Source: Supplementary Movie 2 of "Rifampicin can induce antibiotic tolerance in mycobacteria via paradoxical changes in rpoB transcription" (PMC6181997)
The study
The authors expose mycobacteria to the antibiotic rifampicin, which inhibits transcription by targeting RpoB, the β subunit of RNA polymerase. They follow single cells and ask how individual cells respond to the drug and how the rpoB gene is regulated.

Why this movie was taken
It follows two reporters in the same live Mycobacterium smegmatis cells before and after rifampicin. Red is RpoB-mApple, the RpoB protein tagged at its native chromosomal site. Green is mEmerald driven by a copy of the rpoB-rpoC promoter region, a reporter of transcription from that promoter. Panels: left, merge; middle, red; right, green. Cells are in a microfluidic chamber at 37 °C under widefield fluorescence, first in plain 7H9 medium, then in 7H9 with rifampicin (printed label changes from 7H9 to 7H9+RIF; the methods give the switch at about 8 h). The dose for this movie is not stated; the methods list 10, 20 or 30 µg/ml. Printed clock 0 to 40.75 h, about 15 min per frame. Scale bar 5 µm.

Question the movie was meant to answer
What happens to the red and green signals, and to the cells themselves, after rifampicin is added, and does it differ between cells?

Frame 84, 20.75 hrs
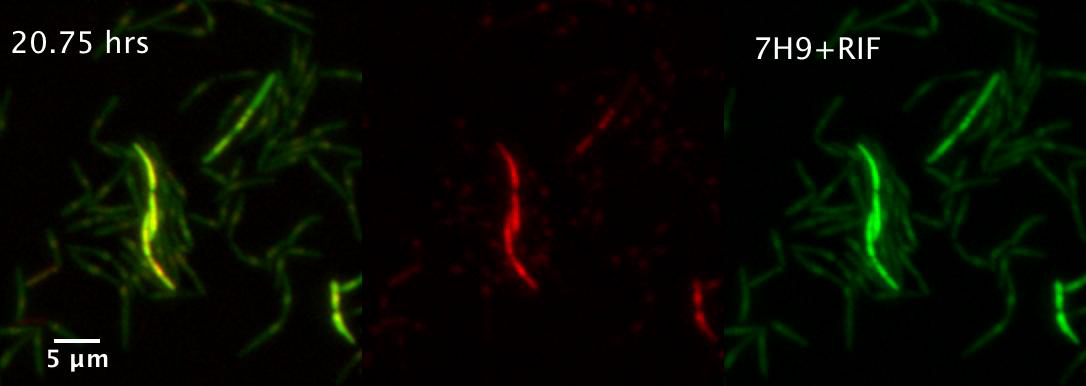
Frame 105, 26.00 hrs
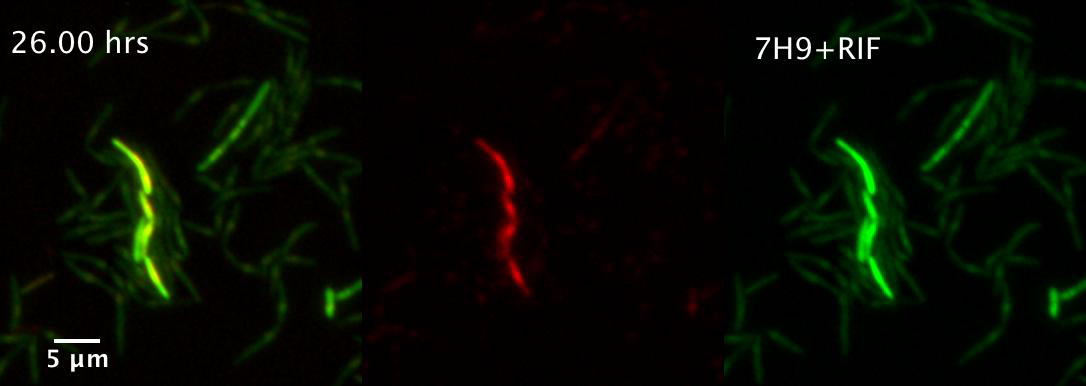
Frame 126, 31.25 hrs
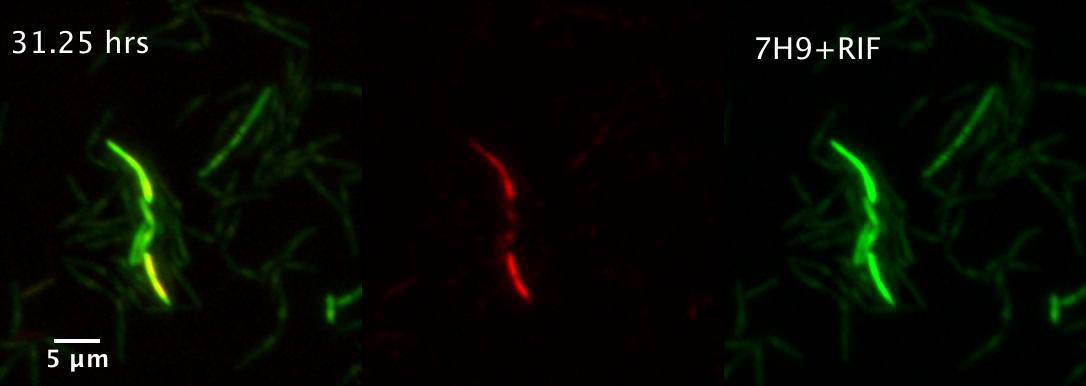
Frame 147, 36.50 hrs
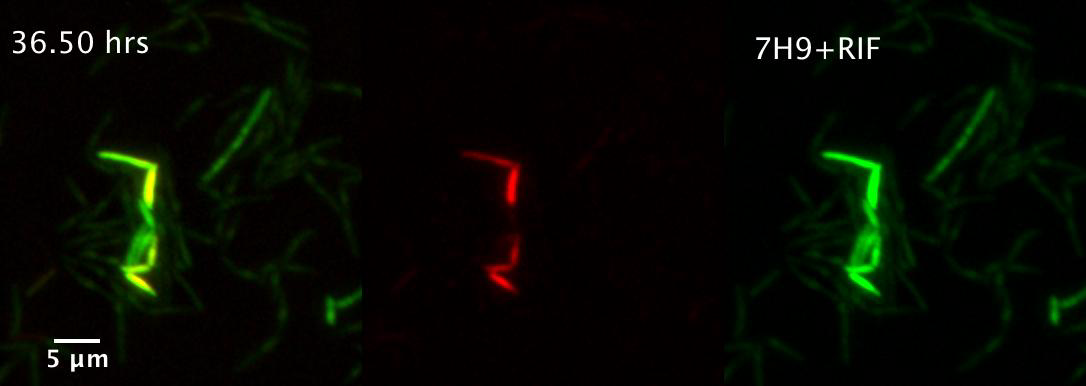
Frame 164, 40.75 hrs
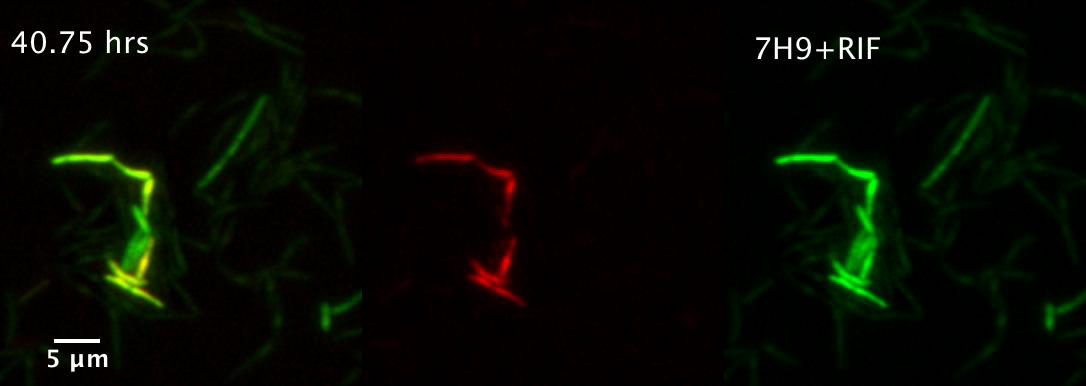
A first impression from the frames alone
Two sister lineages give the same outer-on, inner-off pattern of RpoB. Seen: after the divisions near 23.5 h, both outer cells keep or regain RpoB-mApple and extend, while both inner cells fade to faint spots without visible growth. The pattern is a mirror image across the first division plane. Known: in mycobacteria, daughters inherit poles of different age and grow unequally. Inference: with chain order preserved, the outer cells hold the older poles, so something tied to pole age or recent growth may decide who keeps making RpoB. Crowding of the inner cells is a rival, and this is only two divisions.

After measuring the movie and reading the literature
Sister bacteria split into growers and faders
In one surviving family of bacteria under rifampicin, the cells at the two ends of the chain kept or regained RNA polymerase and grew while those between them faded, but this end-versus-middle pattern held in only 2 of the 5 divisions that could be scored, so it does not support an effect of cell-end age.

Pole age could not be measured here: no old wall is labelled, and it can only be inferred from chain order. The one test the movie allows, whether later and neighbouring divisions follow the same rule, came out against it: 2 of 5 scorable sister pairs are outer-on and inner-off.

Most cells in this field stop growing in rifampicin and lose RpoB. One bright founder grew and divided. Between frames 97 and 133 its upper outer descendant lengthened from 7.2 to 9.4 um, and the lower outer one regained red (121 at frame 94, 234 at 115) and grew by roughly 2 um with about 1.5 um error. Inner red fell from about 200 to 46. Outer red also fell late, to about 140-149. Cells rise and fall in the same frames, so bleaching alone cannot explain it.

The description needs correcting. Constrictions appear at 18-20 h; 23.5 h is a snap. The upper inner cell probably pinched in two, giving at least five segments. The mirror is in outcome, not timing. Inner growth is unmeasured because cells overlap.

In the next division of the upper outer cell, the inner daughter was brighter at all 11 sampled frames from 134 to 154, and the outer daughter barely lengthened (6.1 to 6.4 um), although it carries the same outer end. The lower outer cell's daughters both stayed on, and a right-edge pair faded together. In Movie 1, some end cells fade while interior red stays high, but I did not track lineages there. None of these pairs is a clean on/off split, so they weaken a general rule without directly testing which side wins when sisters do diverge. Crowding is not excluded for these cells, though the founder grew inside the dense cluster.

Inner red decays with half-lives of 3.6-3.9 h, close to three other arrested bright cells (3.4-4.3 h). The simplest inference is that these daughters stopped making RpoB like other arrested cells. The mechanism is untested.

The source paper already reports this divergence: 21 of 66 dividing cells gave one grower and one arrested sister (Fig. 3h), Supp. Fig. 13d plots it, and Supp. Fig. 14 finds size and RpoB unpredictive. I found no pole or position analysis. Two such divisions with random sides would both be outer-on one time in four. New poles do lag in M. smegmatis (PMC6978421), so a weak bias remains possible, at about 10%. What is left as new is the placement in two related divisions, too few to carry a claim.

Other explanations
1. Old-pole advantage, about 12%. For: 2 of 2 divergent pairs outer-on; old poles grow before new ones (PMC6978421); the founder extended mainly at one end, lower tip y about 205 to 257 with the top at 162-170, frames 32-56 (neighbours may affect the lower tip). Against: 3 of 5 scored pairs do not follow it; A's outer daughter is dimmer and nearly static for 4.5-5 h; Movie 1 end cells fade. Pole age itself was never measured.
2. Crowding of inner cells, about 8%. For: inner cells overlap others. Against: the founder grew inside the dense cluster; Movie 1 interior cells stay bright in a packed bundle. D's inner daughter dims and recovers (68 to 150, frames 146-154), but that box may include neighbours. Not excluded for these cells.
3. Imaging artefact, about 5%. Bleaching alone cannot make D rise while inner cells fall in the same frames. Overlap, clipping and compression limit the numbers.

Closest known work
PMC6181997 (opened; source, nearest): same divergence of sister RpoB and growth in rifampicin, with counts; differs in not scoring pole age or position. What is left as new is only the mirror placement in two related divisions. PMC6978421 (opened at passages): M. smegmatis new poles lag before fast growth, even when freed from the sibling; cites lamA loss reducing growth asymmetry and rifampicin survival; no RpoB reporter. PMC9678360 (not opened, abstract only): LamA and asymmetric polar growth. PMC7242378 (not opened, abstract only): LepA mutants with rifampicin-specific phenotypic resistance. My searches found no open paper testing pole age against RpoB accumulation in rifampicin; that is a limit of the search, not proof of absence.

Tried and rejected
Splitting the inner cells at y 218-260 failed because rods overlap; those zones are mixed. D's boundary jumps by about 1.5 um. Third-generation comparison limited to frames 134-154, because the layout shifts at 156 and the path corner moves; after the shift the two medians are similar (for example 151 and 146). The box and path methods agree in sign at those frames. Nonresponder half-life not fitted because the mask shrinks. My first draft called the 3 non-matching pairs refutations; they weaken a general rule but do not directly test side choice in Type IV divisions. Older pole-age and antibiotic papers did not come up in six searches plus one more, so none is cited as a test.

